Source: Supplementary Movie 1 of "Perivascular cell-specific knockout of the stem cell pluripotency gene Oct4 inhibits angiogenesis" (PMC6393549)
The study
The authors delete the gene Oct4 in smooth muscle cells and pericytes (the cells that wrap blood vessels) of adult male mice, injure tissue, and study blood vessel growth. One injury is a chemical (alkali) burn to the centre of the cornea, after which they image the vessels at the corneal edge (limbus) in living, anaesthetised mice.

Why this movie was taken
It shows a control mouse with intact Oct4 (Oct4 SMC-P WT/WT), 3 days after the burn; a matching movie shows a knockout. Green is eYFP, switched on by tamoxifen in Myh11-expressing smooth muscle cells and pericytes. Red is 70 kDa rhodamine-dextran, a tracer injected behind the other eye within minutes before recording. Single panel, one field of view, confocal; each frame is a maximum intensity projection of 25–30 planes 3 µm apart. Recorded repeatedly for 90 min; 50 frames in the file. No clock or scale bar seen in the frames supplied.

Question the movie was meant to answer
Where is the injected dextran relative to the vessels, and does its distribution change over the recording?

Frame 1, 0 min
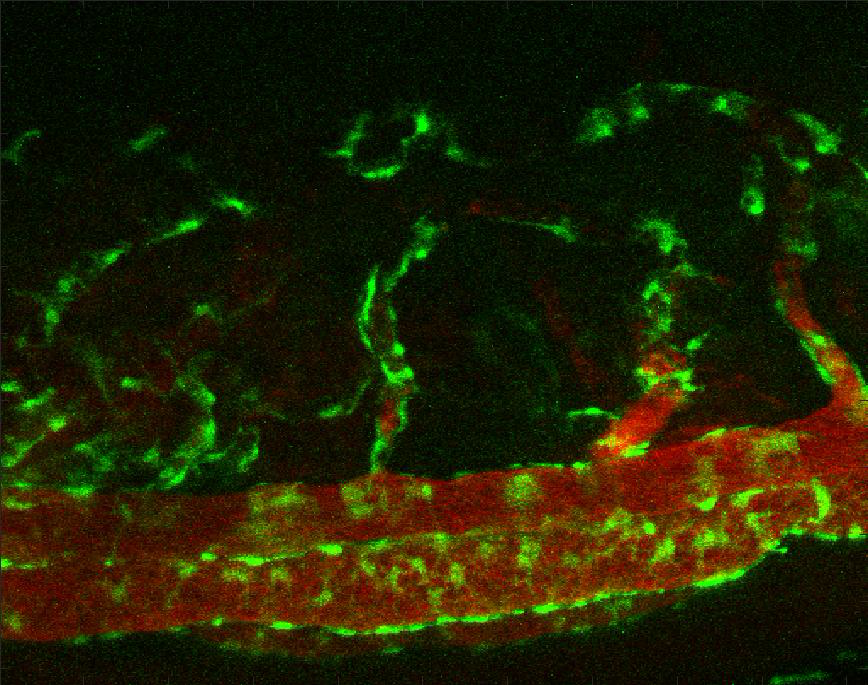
The vessels at the limbus supply the edge of the normally avascular cornea, and three days after the burn they are probably under strong angiogenic and inflammatory drive. Endothelium, which is unlabelled here, lines each vessel; eYFP marks the smooth muscle cells and pericytes outside it, along with any descendants that have moved or changed state. In other vascular beds, these mural cells steady the endothelial junctions, while injury signals such as VEGF loosen them. Dextran of 70 kDa is large enough to stay mostly in plasma where the barrier holds, so its escape into the stroma over 90 minutes would report leak in this Oct4-intact control.

At the start, the tracer is largely intravascular. It fills two broad, adjoining limbal trunks and the bases of branches leaving them, with sharp edges against nearly dark stroma. eYFP cells line the trunk margins, lie in patches across their walls and sheathe the branches discontinuously. Farther out, eYFP cells trace arcs and loops containing little or no detectable dextran. Those segments may be narrow, slowly perfused or not yet filled, or some cells may lie off open lumens; the projection cannot separate these possibilities. Faint tracer streaks between branches are probably thin capillaries, though early leak is not excluded.

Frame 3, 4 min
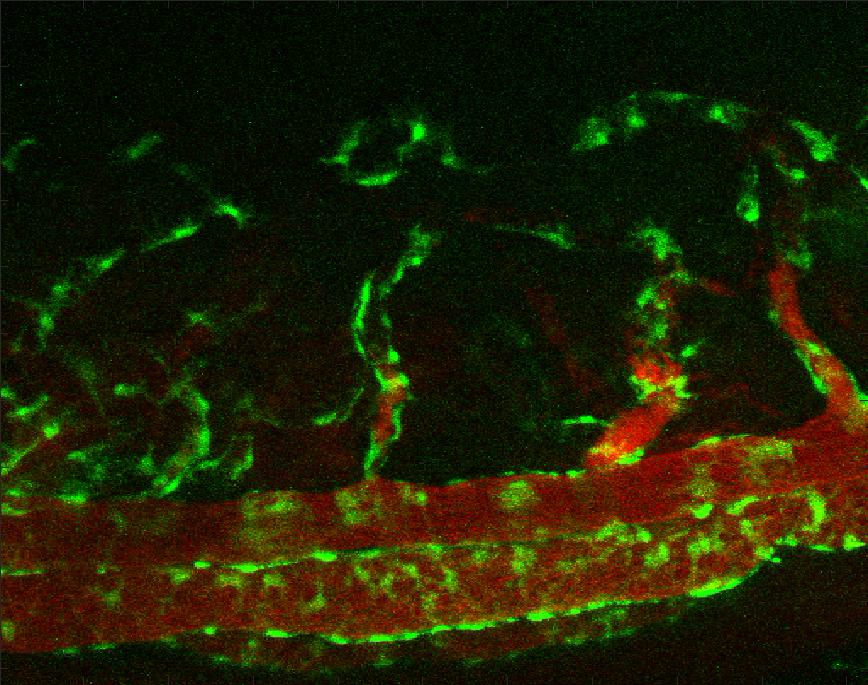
The limbal vessels still hold most of the dextran in their lumens after four minutes. The trunks keep sharp borders, and no halo is spreading along them into the stroma. A small diffuse patch of tracer is just becoming detectable beside the base of the left middle branch. It could be early leak or tracer lying deeper than the sharp vessels, and one brief rise cannot separate the two.

Tracer grows stronger in the branches, especially beyond the eYFP-cell cluster on the broad middle-right branch, in a thin side vessel leaving it, in the left middle branch and along the right-hand branch. This is probably plasma filling slowly perfused segments, although the tissue has also shifted slightly and a change in depth could add to the gain. The faint streaks between branches keep their narrow outlines, which favours thin capillaries over early leak.

The eYFP cells hold their places relative to one another, as expected, since mural cell migration usually takes hours. The distal arcs and loops still contain little or no detectable dextran.

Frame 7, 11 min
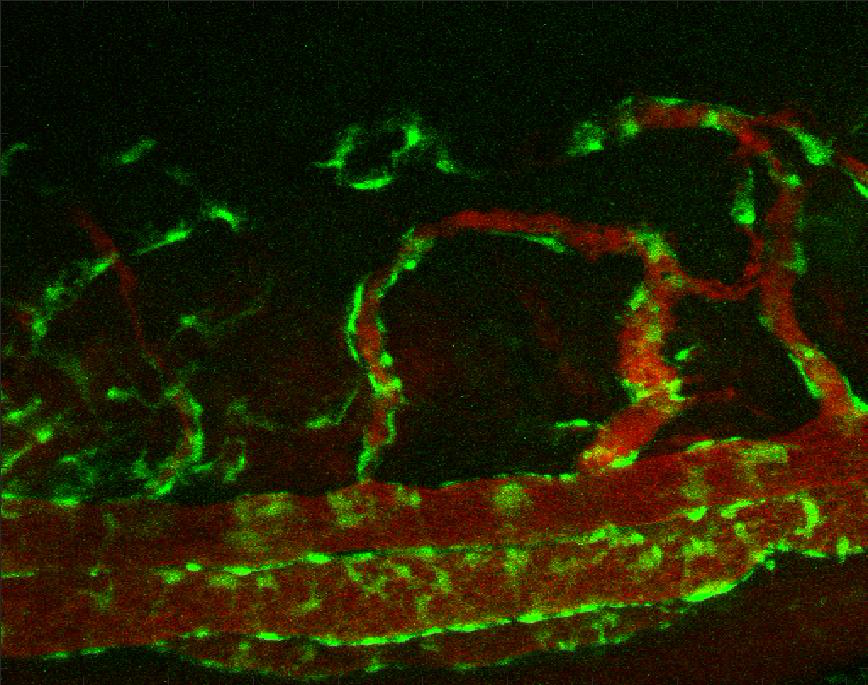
Plasma carrying dextran is reaching lumens farther out in the limbal network. Along the right-hand branch, tracer climbs past its earlier limit by 6 to 7 minutes, then spreads into the distal arc. The arch joining the two middle branches fills faintly at first and strongly by 11 minutes, and the thin link toward the right-hand branch strengthens. On the left, a separate thin vessel fills outward from the trunk between about 9 and 11 minutes. The eYFP cells beside the arch and right-hand arc barely move, so existing vessels are filling; endothelial sprouting would take hours. A freely flowing capillary normally fills within seconds, so flow here is probably sluggish or intermittent. The late jump in the arch may include some depth drift, but steady eYFP signal argues against drift alone.

Several arcs that looked empty therefore have open lumens; the small distal ring still holds no detectable tracer. The new lumens have sharp edges even where eYFP cells are sparse. Softer tracer is now present too: the patch beside the left middle branch persists, a fainter one is appearing inside the arch, and the tissue beyond the trunks, away from the cornea, has roughly doubled its faint signal. Leak or deeper tracer could give any of these.

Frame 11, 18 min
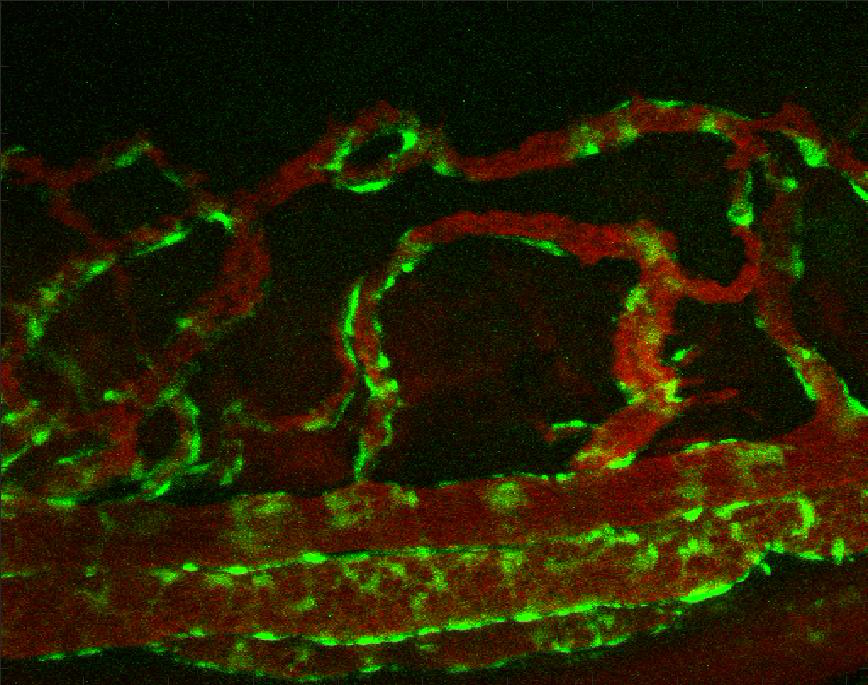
Plasma carrying dextran now runs through the whole outer arcade, joining branches that had looked separate. From the right-hand arc, the tracer front creeps past the eYFP cells at its tip by 13 minutes and reaches the small ring by 15. By 17 minutes it has passed the ring and filled a wide vessel descending toward the trunk, plus the left-hand arcs. The separate thin vessel on that side had already filled to a distal fork by 13 minutes. Its middle stretch dims modestly from 15 minutes, before the wide route fills, while its base stays bright, so diverted flow need not be the cause. A slow advance followed by a sudden jump suggests that a stagnant or blocked segment began to conduct.

The ring is therefore perfused, and its eYFP cells sat on an existing lumen. The same holds for the short vessel beside the left middle branch, filled by 18 minutes. Even where eYFP cells are sparse, the network's tracer stays in vessel-shaped tracks. The hazes near the trunk and inside the arch strengthen slightly without an advancing edge. Diffuse tracer beyond the trunks, away from the cornea, peaks near 15 minutes while eYFP signal also rises there, so deeper tissue entering the imaged volume is likely, but leak remains possible.

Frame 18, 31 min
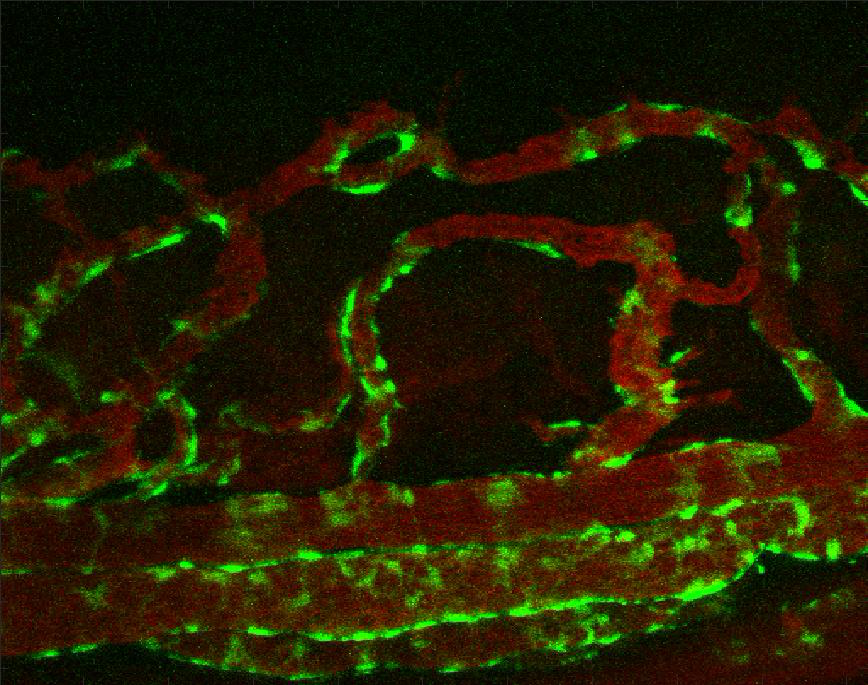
The outer arcade stays open and perfused, and the limbal network looks close to evenly filled. Tracer in the trunks falls by under a tenth, and in the middle-right branch and arch by about 15%. Plasma clearance or bleaching would dim them all, with slower local flow or focus accounting for the difference.

Diffuse tracer is the main change. The patch inside the arch, already faint at 18 minutes, builds until about 29 and then drops sharply by 31. The haze between the left middle branch and the trunk peaks at 28 to 29 minutes and falls with it, but remains visible. Escaped 70 kDa dextran would be expected to spread and linger, not vanish within two minutes, so this pair more probably reflects deeper tracer moving through the imaged depth than leak.

At the outer edge, a faint, thin tracer streak appears from about 20 minutes, projecting from the arcade beside the ring toward the cornea. It may be plasma in a narrow sprout, since growth this fast is unlikely; in sutured mouse corneas, sprouts without pericyte cover are often open and perfused to their tips (PMC6045577). Slight leak at a tip is also possible. Elsewhere the vessel walls keep sharp borders, and the eYFP cells stay put.

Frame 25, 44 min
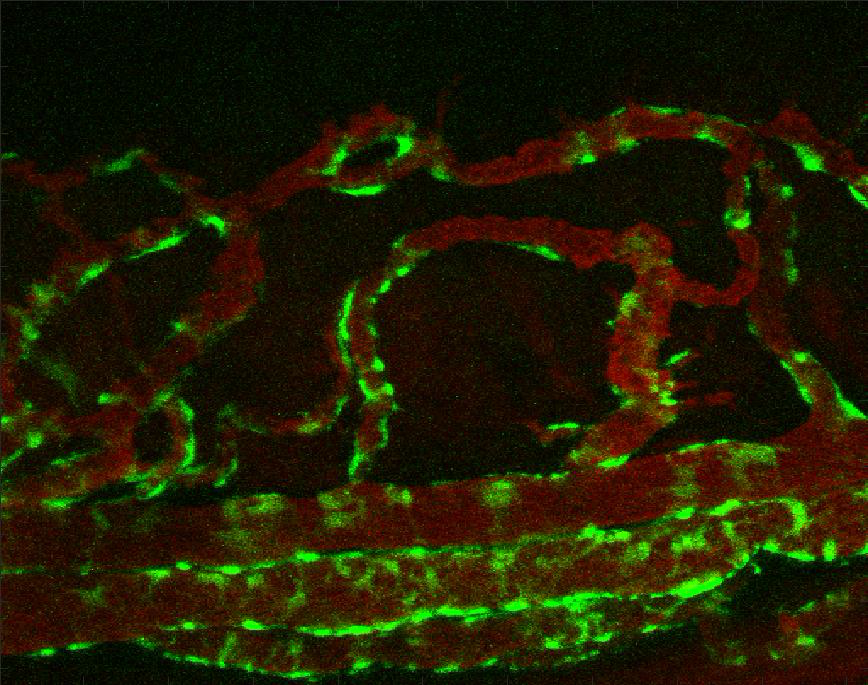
The limbal vessels keep their dextran inside, and the network has largely settled: no new lumen fills and none visibly closes between 31 and 44 minutes. Tracer in the trunks, arch and middle-right branch falls together by about 8%, so plasma clearance or bleaching is more likely than leak. The outermost left-hand arcs fade faster, the farthest losing about half its signal, while the right part of the outer arcade hardly changes. The eYFP cells along that farthest arc dim as well, which points to that edge leaving the imaged depth.

The haze between the left middle branch and the trunk persists, strengthens again to a peak at 42 minutes, then is nearly gone at 44. Escaped 70 kDa dextran would hardly clear stroma that fast, which supports a deeper tracer-filled structure moving out of the imaged depth.

The thin streak beside the ring keeps its length and width, as does the main stub off the middle-right branch. That favours plasma held in narrow, perhaps blind-ended lumens over leak from a tip. eYFP cells hold position.

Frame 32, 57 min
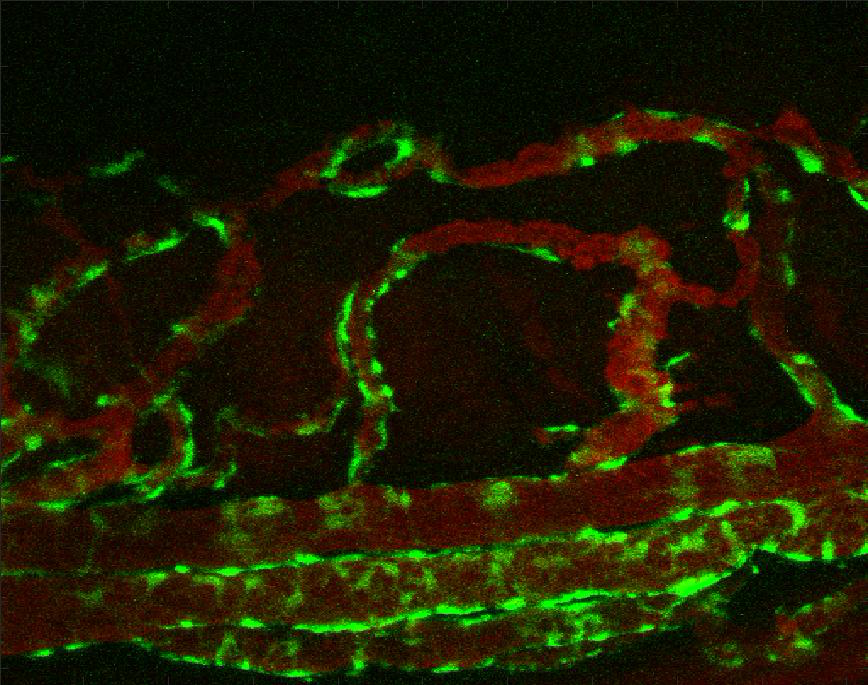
The limbal vessels still confine most of the dextran: the trunks, arch and middle-right branch keep sharp borders, and no halo spreads from them. Tracer thins around the ring and in the left-hand arcs, where the outer margins fade to about half or less, and the streak beside the ring fades within the first few minutes. The stubs off the middle-right branch dim later.

The right part of the outer arcade does the opposite and strengthens by about a tenth, and the arch slightly, while the trunks keep dimming. Plasma clearance or bleaching cannot give opposite changes along one connected arcade. A slight tilt or depth change could, lifting one side out of the imaged depth and bringing the other in; plasma flow shifting toward the right is the biological alternative. eYFP cells around the ring stay bright and in place, but those on the farthest left arc have dimmed, which favours tilt.

A faint oblique band of tracer inside the arch keeps the narrow, steady course it has had from the start, as a deeper vessel would. A very faint background remains between the branches and inside the arch. It shows no outward front, but slight leak cannot be excluded. The streak's loss could reflect depth or emptying, so whether it was a blind-ended lumen stays open.

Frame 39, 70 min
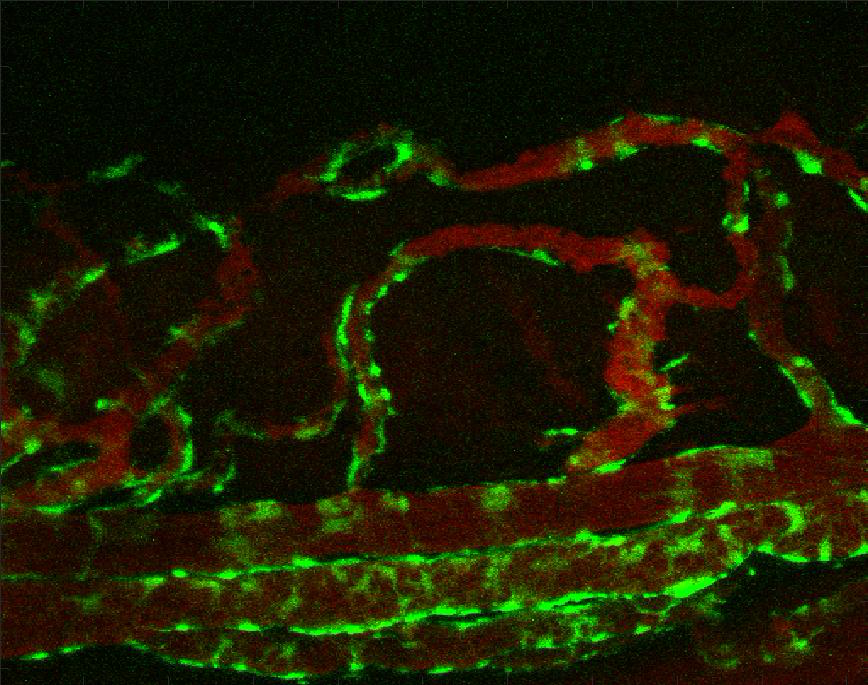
The limbal vessels still hold most of the dextran in their lumens at 70 minutes. The trunks, arch and middle-right branch keep sharp edges with no tracer front entering the stroma, so the endothelial barrier holds at this tracer size, within the movie's sensitivity.

Tracer keeps thinning around the ring and in the link beside it, leaving a near-gap between ring and wide descending vessel by 68 to 70 minutes. At 64 minutes, however, the link, ring and left-hand arcs regain tracer together, the right part of the outer arcade weakens, and within two minutes all of this reverses. Several lumens could hardly refill and empty so fast in a network that had filled slowly, so a brief change in imaged depth or tilt is the likelier cause, and it shows that the link still held tracer then. The slower fading on that side therefore probably owes much to depth, though weaker plasma flow may add to it. The eYFP cells there hold position, giving no sign that mural cells are leaving.

The main stub off the middle-right branch stays visible as a thin, faint streak. Its persistent narrow outline favours a fine lumen over leak, though the projection cannot show whether it is blind-ended. The oblique band inside the arch also stays narrow, supporting a deeper vessel.

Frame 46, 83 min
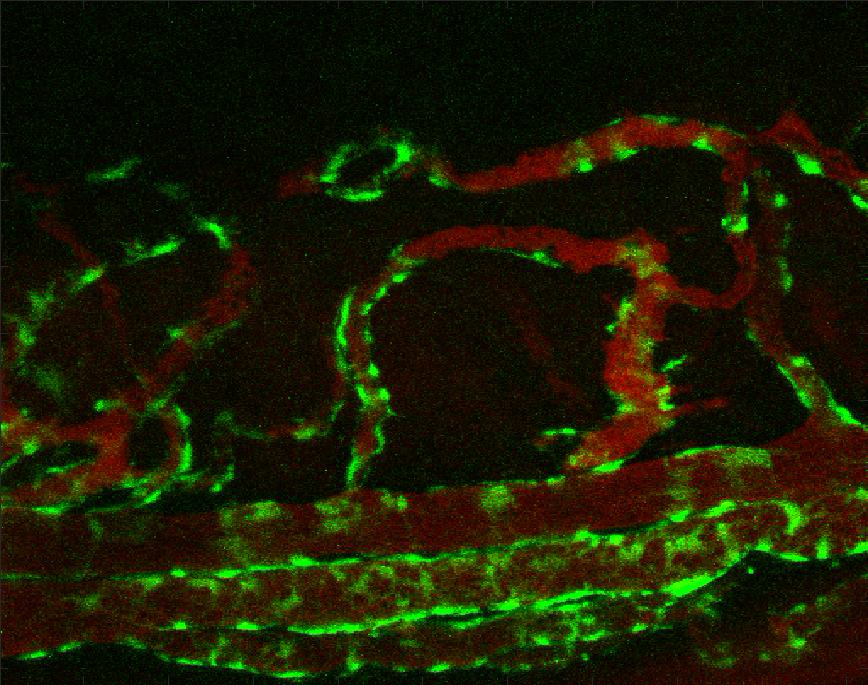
The limbal vessels still hold the dextran at 83 minutes, but tracer changes within the fine lumens. The main stub off the middle-right branch strengthens by 75 to 77 minutes and stays strong to a slightly swollen, sharply bounded end with no obvious eYFP cover. Plasma refilling a narrow sprout or capillary is more likely than leak, because no halo forms around it; a small depth change could also brighten it. In sutured mouse corneas, sprouts lacking pericytes are often perfused (PMC6045577), so sparse cover there would not be unusual.

At the outer arcade, the break between the ring and the wide descending vessel becomes complete, leaving a short stump beside the ring, and the upper end of the descending vessel fades while its lower part holds steady. The thin left-hand vessel does not gain tracer, so nothing shows flow returning to it. A stalled or narrowed link would look like this, but so would the outer margin leaving the imaged depth, as its brief return at 64 minutes suggested. eYFP cells around the ring stay put, so nothing suggests mural cell loss. The trunks and arch keep sharp edges.

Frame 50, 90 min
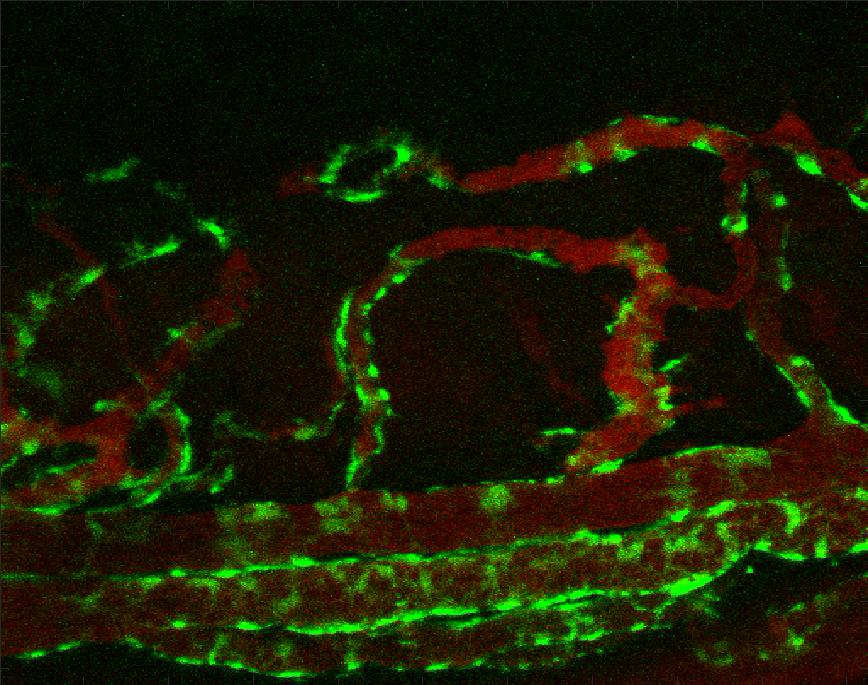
The limbal network is nearly static over the last seven minutes, and its dextran is still mostly inside the lumens at 90 minutes. The trunks, arch and middle-right branch keep sharp borders, and the neighbouring stroma gains no visible tracer. On the corneal side of this control, then, tracer distribution changed mainly through filling of lumens and later fading of some, without demonstrable leak of a 70 kDa molecule; slow or slight leak could still be missed. Beyond the trunks, away from the cornea, diffuse tracer remains about twice its starting level, and here leak and deeper tissue cannot be told apart.

The stump beside the ring and the gap beyond it persist, so the link to the wide descending vessel has not reappeared, whether from stalled flow, narrowing or focus. The main stub keeps its length and bounded end, as expected of plasma in a fine lumen, and the oblique band stays narrow.

Tracer is fainter in the trunks than in the arch and middle-right branch. Sluggish branches may be retaining older, richer plasma while the trunks carry cleared blood. The middle-right branch already outshone the trunks by 7 minutes, however, so depth or optical differences explain part of this. eYFP cells hold position, with no sign of detachment.

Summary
The limbal vessels carry plasma toward the injured cornea. Endothelium, unlabelled here, is expected to form the barrier, with eYFP mural cells discontinuously sheathing it. At 0 min, dextran fills the trunks and branch bases, while eYFP cells outline arcs with little or no detectable tracer. By 11 min, plasma fills the arch between the middle branches, the right-hand arc and a thin left-hand vessel; by 17–18 min it runs through the outer arcade, ring and wide descending vessel. Existing lumens were therefore filling, since sprouting takes hours. The slow advance suggests sluggish or intermittent flow.

The network then settles, and trunk tracer declines steadily, as clearance or bleaching would give. Diffuse patches beside the left middle branch and inside the arch build from 4–11 min and collapse abruptly at 31 and 44 min, more like deeper tracer than leak. From about 31 min the left outer margin fades while, from about 50 min, the right part of the arcade strengthens. The link between ring and descending vessel is nearly empty by 68–70 min and stays so. At 64 min these changes briefly reverse together, so depth or tilt probably explains much of them. eYFP cells keep their places beside the vessels.

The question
Dextran stays mostly inside the lumens. Its distribution changes mainly by filling distal vessels (0 to 11 min, then to 18 min), followed by apparent emptying of some at the outer edge. No sustained halo spreads into the corneal-side stroma, and the avascular cornea stays near background throughout. Faint background between the branches rises modestly during the first hour and could hide slight leak. Diffuse tracer beyond the trunks, away from the cornea, more than doubles by 15 min and stays about twice its starting level. eYFP cells emerge there too, favouring deeper tissue entering the imaged volume, but leak there is not excluded. In the matching knockout movie, a broad haze already lies on the corneal side in the first frame, at roughly a third of vessel signal; here the figure is about a twentieth. Display settings may differ and this is one field of each genotype, so the contrast fits a barrier role for perivascular Oct4 without proving it.

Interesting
1. Plasma takes up to 18 minutes to reach some open lumens, with jumps after slow advances. Leukocyte plugging, low pressure or mural constriction could delay it; in wounded mouse corneas leukocytes do roll in new venules (PMC6045577). I am fairly confident of late filling, unsure of cause; fast line scans with labelled blood cells and leukocytes would test it.

2. The link beside the ring loses tracer by about 70 min. Stalling or narrowing before pruning would look like this, but its brief return at 64 min, along with other outer vessels, favours depth, and the thin neighbouring vessel gains no tracer to suggest flow switching. My confidence in any flow change is low; full z-stacks, an endothelial label and imaging over following days could distinguish stalled flow, narrowing and regression.

3. The arch and the main stub's end retain tracer with sharp edges despite sparse eYFP cover. In sutured mouse corneas, sprouts without pericytes are often perfused, and venules carry less mural cover than arterioles (PMC6045577). Endothelium here may hold 70 kDa dextran without continuous mural contact, or unlabelled pericytes may be present. Confidence is moderate for retention, low for missing cover; NG2 and PDGFRβ staining, smaller dextrans and local pericyte ablation would test this.

